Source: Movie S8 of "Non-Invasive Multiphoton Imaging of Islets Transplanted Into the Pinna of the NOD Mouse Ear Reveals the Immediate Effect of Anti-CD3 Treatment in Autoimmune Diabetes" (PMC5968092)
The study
The authors graft pancreatic islets under the skin of the mouse ear pinna and film them through the intact skin by multiphoton microscopy in living, anaesthetised mice. They use this to study immune cells at the islets and the effect of a non-Fc-receptor-binding (aglycosyl) anti-CD3 antibody in autoimmune diabetes.

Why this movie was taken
It is the recording made before anti-CD3 injection, for comparison with a recording made after it. Islets from a NOD-scid donor were grafted into a NOD-hCD2-GFP recipient, a strain prone to autoimmune diabetes. Green: T cells (GFP). Red: blood vessels (quantum dots injected into the blood). Blue: collagen (second harmonic signal). The islets carry no colour of their own. For another ear movie, the paper identifies round holes in the collagen as hair follicles. Single panel; the printed clock runs from 0 to about 29.5 min over 53 frames (about 34 s apart if evenly spaced). Scale bar 90 µm. The day after grafting is not stated for this movie.

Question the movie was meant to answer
Where are the T cells in the grafted ear, and how do they move, if at all, before antibody is given?

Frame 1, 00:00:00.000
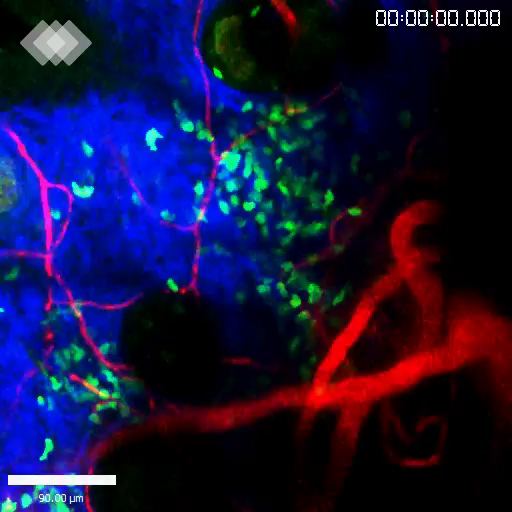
Host T cells have already left the blood and gathered in the grafted ear skin, as expected of an autoimmune attack on islets. The NOD-scid donor lacks T cells of its own, so the GFP-positive cells come from the autoimmune-prone recipient. In NOD mice, such cells typically exit through venules, crawl through the matrix and slow or stop where they recognise islet antigen on presenting cells or beta cells. Anti-CD3 binds the receptor complex used for that recognition, so this recording provides the baseline for their positions and movement.

The T cells are unevenly distributed: dozens crowd beside fine vessels between two round collagen gaps, probably hair follicles, with a smaller cluster farther along the dermis, a third dense group cut off by the edge of the field beyond it, and scattered cells in dense collagen. The largest group lies where collagen signal fades, perhaps at an islet border, but the unlabelled islet cannot be placed, and collagen signal also falls with depth or tilt. Quantum dots fill narrow capillaries and wider vessels, probably venules, without obvious leakage, so the tissue is perfused. Most T cells appear outside the lumens. Rounded and elongated cells coexist, hinting at both paused and crawling cells, but only later frames can show motility.

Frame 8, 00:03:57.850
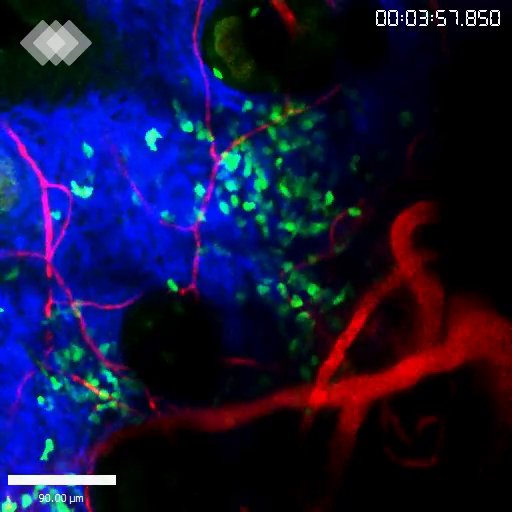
Most of the host T cells are holding their positions. A T cell crawling freely through inflamed dermis typically averages more than 2 µm per minute (PMC7393769), so four minutes would carry it about a cell length or more. Here the main crowd and the smaller cluster keep almost the same arrangement, and individual cells mostly just change outline, such as the curved cell beside the capillary loop. Elongated cells stay put too, so the earlier hint that they were crawling is weakened. Antigen recognition could be holding the cells, but dense matrix or a resident, slow-moving state would look similar.

The blood vessels change more. The oblique branch joining the large vessel narrows progressively, from about 14 to 11 µm, or roughly a fifth, while the large vessel keeps its width to within a few per cent. This suggests smooth-muscle constriction, which would make the branch an arteriole rather than the venule suggested earlier. The large vessel also loses about a seventh of its tracer signal, probably as quantum dots leave the blood, but dimming alone should affect both vessels alike and would not narrow only one.

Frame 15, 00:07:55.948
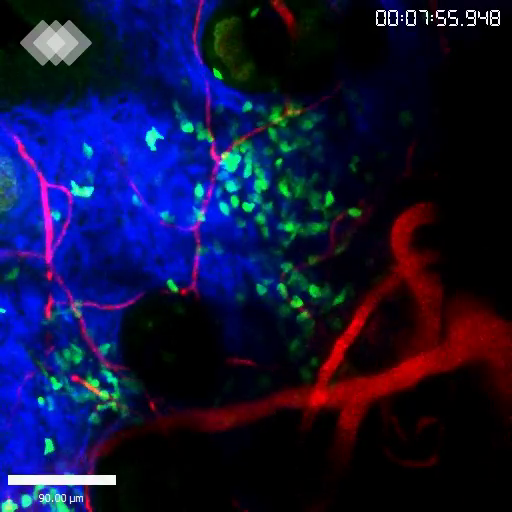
The host T cells remain in place, so their arrest now spans nearly eight minutes. Recognisable cells in the main crowd, in the smaller cluster and at both follicle edges generally shift less than a cell diameter, implying net speeds of about 1 µm/min or less. They are not rigid, though: the elongated cell below the smaller cluster draws into a more compact shape, and the cell beside the capillary loop flattens. Actin-driven probing without net travel would look like this. Because isolated cells in dense collagen stay as still as those in the crowd, contact with islet antigen alone need not explain the arrest; local retention or matrix confinement could contribute.

The oblique branch stays narrow, with at most slight further narrowing, so most of its earlier change has levelled off. Sustained arteriolar tone could explain this, but some capillary segments fade while others appear, keeping a shift in focus or tissue tilt plausible.

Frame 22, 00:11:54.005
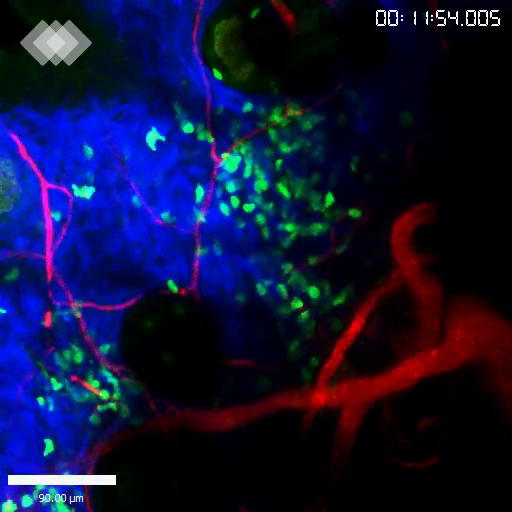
The T cells remain arrested while tracer fades in the vessels beside them. After nearly twelve minutes, the crowd, the smaller cluster and the isolated cells in dense collagen hold nearly the same arrangement. The cell beside the capillary loop again changes outline, becoming more compact and lobed without leaving its place, so its cortex is active but not producing travel. No clear recruitment or departure is visible, suggesting a settled infiltrate, though slow turnover could escape notice.

The oblique branch holds its reduced calibre at about 10 µm, so its narrowing has stopped, as a vessel would that has reached a new smooth-muscle tone, whether set by sympathetic drive, cooling or anaesthesia. The large vessel loses about another tenth of its plasma signal over these four minutes with little change in width, whereas collagen and GFP hardly dim. Quantum-dot clearance from the blood therefore probably explains much of the fading of fine vessels, although reduced perfusion or a small depth shift could contribute in segments that break up. The T cells show no matching change in movement.

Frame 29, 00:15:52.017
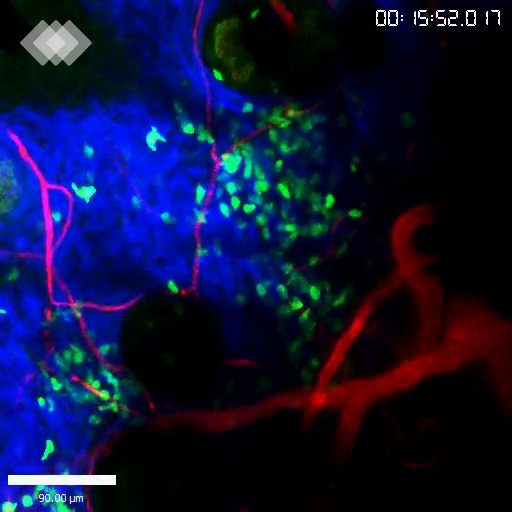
The host T cells stay arrested through nearly sixteen minutes, with no clear recruitment, departure or directed crawling in either group. Their cortices remain active: the cell beside the capillary loop changes from a lobed to a more triangular outline, and the isolated cell below the smaller cluster stretches into a tapered shape with only a slight shift. Both sit in dense collagen, so these T cells can remodel actin and probe without gaining net travel. What holds them, whether antigen contact, adhesion or confinement, remains unresolved.

The oblique branch mostly holds its reduced calibre, with at most slight further slimming, so any constriction has slowed. Among the capillaries, one crossing the dense collagen nearly disappears, while the vertical capillary near the loop becomes more continuous. Such opposite changes argue against uniform quantum-dot clearance as the only cause; uneven capillary flow or a small depth shift fits better. The T cells show no matching response.

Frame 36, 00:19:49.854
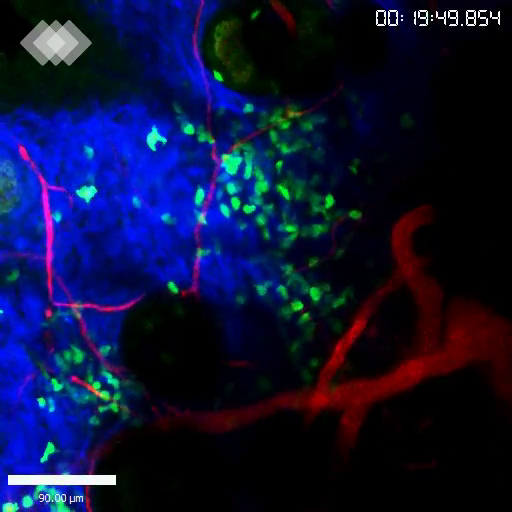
A small capillary loop in the dense collagen is losing its plasma signal, while the T cells around it stay arrested. The loop's far limb thins over about three minutes, then largely disappears within the last half minute, leaving a stub at its upper junction. The parent capillary stays bright, so tracer clearance from the blood cannot explain this alone. Plasma may have stopped entering the loop, through capillary narrowing, a blood-cell plug or diversion of flow. However, the parent's upper end thins and shortens at the same moment, so a slight tilt or depth shift is possible, even though adjacent T cells remain visible. Only refilling or continued absence can help decide.

The T cell beside the loop pulls in its protrusion and becomes compact, shifting only slightly; its shape change began before the loop faded, so no causal link is evident. The crowd and the smaller cluster keep their arrangement through nearly twenty minutes. The oblique branch holds its reduced calibre.

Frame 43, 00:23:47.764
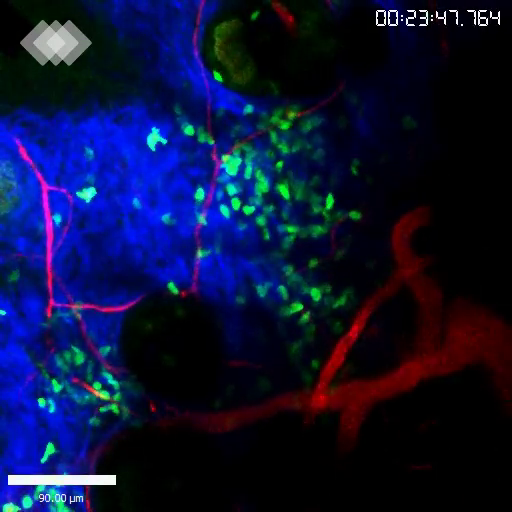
The capillary loop regains its plasma signal, so its loss was temporary. The tracer reappears faintly along the far limb within half a minute, outlines most of the loop by about one minute, and reaches the lower junction by under two minutes; it then persists, though dimmer than before. The parent's upper end recovers at the same time, so plasma supply to both may have dipped together. The T cell enclosed by the loop keeps its brightness to within a few per cent throughout, and the surrounding collagen is unchanged, so the tissue around the loop gives no clear sign of a depth shift. Intermittent capillary flow, in which blood cells briefly exclude plasma, is therefore at least as likely as a slight tilt. Capillary blood usually crosses such a distance within seconds, however, so the gradual refilling suggests that flow resumed slowly rather than that a single plug cleared.

The T cells stay arrested through nearly twenty-four minutes. The cell beside the loop only ruffles its edge, and the crowd and smaller cluster keep their members in place, with no clear arrivals or departures. Their persistent stillness despite the vessel changes suggests local retention. The oblique branch keeps its reduced calibre, consistent with maintained tone.

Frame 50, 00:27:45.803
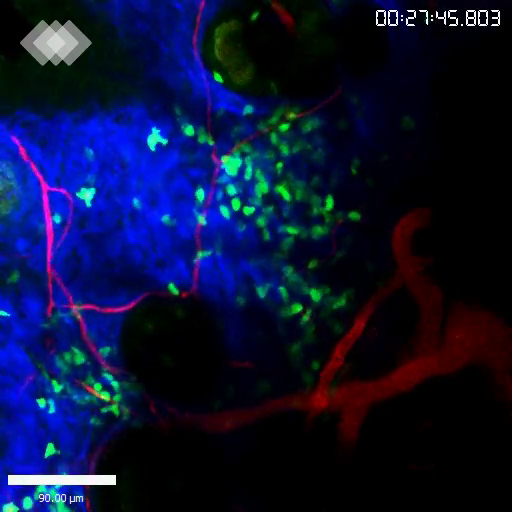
The host T cells are still arrested after nearly twenty-eight minutes, with shape change but no clear travel, recruitment or departure. The cell touching the vertical capillary extends a blunt process into the collagen while keeping its contact, and the tapered cell below the smaller cluster shortens into a triangle. This again looks like actin-driven probing by locally retained cells; antigen contact cannot be tested while the islet is unlabelled.

The capillaries beside them exchange plasma signal abruptly. Near 25 min the parent's lower link to the transverse capillary loses more than half its tracer, and half a minute later the oblique capillary running toward the smaller T-cell cluster brightens more than twofold; it then joins the parent visibly, while the lower link partly returns. Plasma probably switched between parallel routes, because the change is complete between consecutive scans while the T cell enclosed by the nearby loop keeps its brightness. The tissue does shift slightly in the preceding minute, so a depth change cannot be excluded. The loop briefly breaks at its upper junction, with tracer still in its middle, and reconnects within about half a minute, as passing blood cells that exclude plasma could produce.

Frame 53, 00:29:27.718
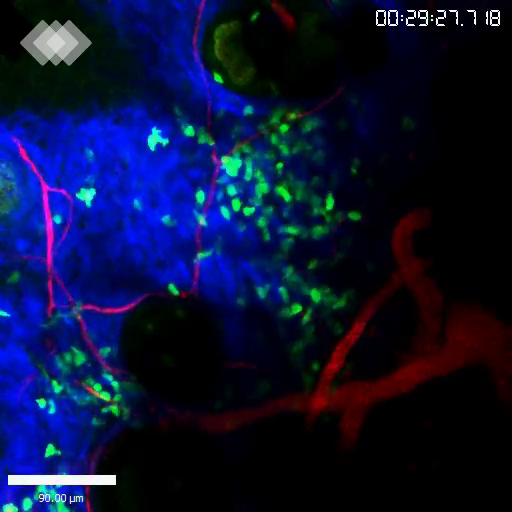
The host T cells end the recording as they began, locally retained and changing shape with little net travel. Over these last 100 seconds the isolated cells in dense collagen, the cell touching the vertical capillary and both groups keep their places. One cell in the main crowd, just below the upper follicle, rounds up where it sits without growing brighter, so it is a change of shape and not an arrival. Once the few micrometres of drift shared by the whole tissue are removed, cells followed through most of the recording end typically 1 to 2 µm, and at most about 6 µm, from where they started. Their net speed is therefore about 0.2 µm per minute or less, far below typical interstitial crawling. Before anti-CD3 this is a settled infiltrate, whether held by antigen, adhesion or matrix.

The side capillary joining the parent vessel regains tracer within about a minute, while the parent's upper end stays nearly constant. Plasma may have re-entered the side branch, although a capillary this faint could also return with a very small depth change. The oblique branch keeps its reduced calibre.

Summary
Autoreactive T cells normally leave the blood, crawl through tissue and stop where they recognise antigen or are otherwise retained. Here host T cells had already infiltrated the perfused graft-bearing skin at 0 min, and they stayed there to 29.5 min. The main crowd, the smaller cluster near the lower follicle, a third group at the edge of the field and the scattered cells in dense collagen kept their arrangement, with no clear arrivals or departures. The cells still reshaped: the curved cell beside the capillary loop flattened by 8 min, was triangular by 16 min and was compact by 20 min, which probably reflects actin-driven probing without travel.

The vessels changed more. The oblique branch narrowed from about 14 to 10 µm over roughly the first 6 min, then held, perhaps through smooth-muscle tone. Tracer in the large vessel fell by about 60% over the recording, probably through clearance from the blood. The capillary loop lost tracer around 20 min and regained it by 24 min, and two neighbouring capillary routes exchanged signal abruptly near 25 min. Intermittent or rerouted flow fits these changes at least as well as a small depth shift, because adjacent T cells kept their brightness. T-cell behaviour did not follow the vessels.

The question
The movie answers this partly. Movement is answered clearly for the cells in view: after shared tissue drift is removed, tracked T cells end typically 1 to 2 µm and at most about 6 µm from their start. Net speed is therefore about 0.2 µm per minute or less, with shape change but no evident crawling. Location is answered in skin terms: T cells crowd beside capillaries between the probable follicles, cluster farther along the dermis, and lie singly in collagen and at follicle edges. Their position relative to the islet is not answered, because the islet is unlabelled.

The cause of arrest is also open. In the paper's recording after anti-CD3 (Movie S9), which shows the same vessels and follicles, about three in ten tracked cells moved more than 7 µm in 8 min, against about one in a hundred here. A rigid matrix alone is therefore an unlikely cause. T cells also moved in another graft recording with no antibody mentioned (Movie S2), so such stillness is not general. Slow turnover or brief excursions could be missed.

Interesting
First, three GFP-positive cells in dense collagen cover 100 to 160 µm², against about 50 µm² for most cells, are more lobed, and also give some signal in the vessel channel. They could be resident T cells, GFP-containing phagocytes or autofluorescent cells. I am fairly sure of the difference and unsure of identity; CD3, CD103 and macrophage staining, plus a GFP-negative recipient, would test it.

Second, single T cells sit at the rims of both probable follicles throughout. In resting flank skin, regulatory T cells are mostly non-motile and lie beside follicles (PMC8143438), so these may be held independently of the islet. Confidence is low to moderate; compare ungrafted ears and stain for Foxp3 and residency markers.

Third, the oblique branch narrows early while the large vessel hardly does, and it keeps its new width as its tracer later dims by nearly half. That favours real arteriolar constriction over falling signal, with moderate confidence. A cool ear could both constrict an arteriole and slow T cells everywhere, which is a guess; an unheated imaging window can cool skin to 32 to 33 °C (PMC6718468). Temperature control, smooth-muscle actin labelling and a vasodilator would test it.

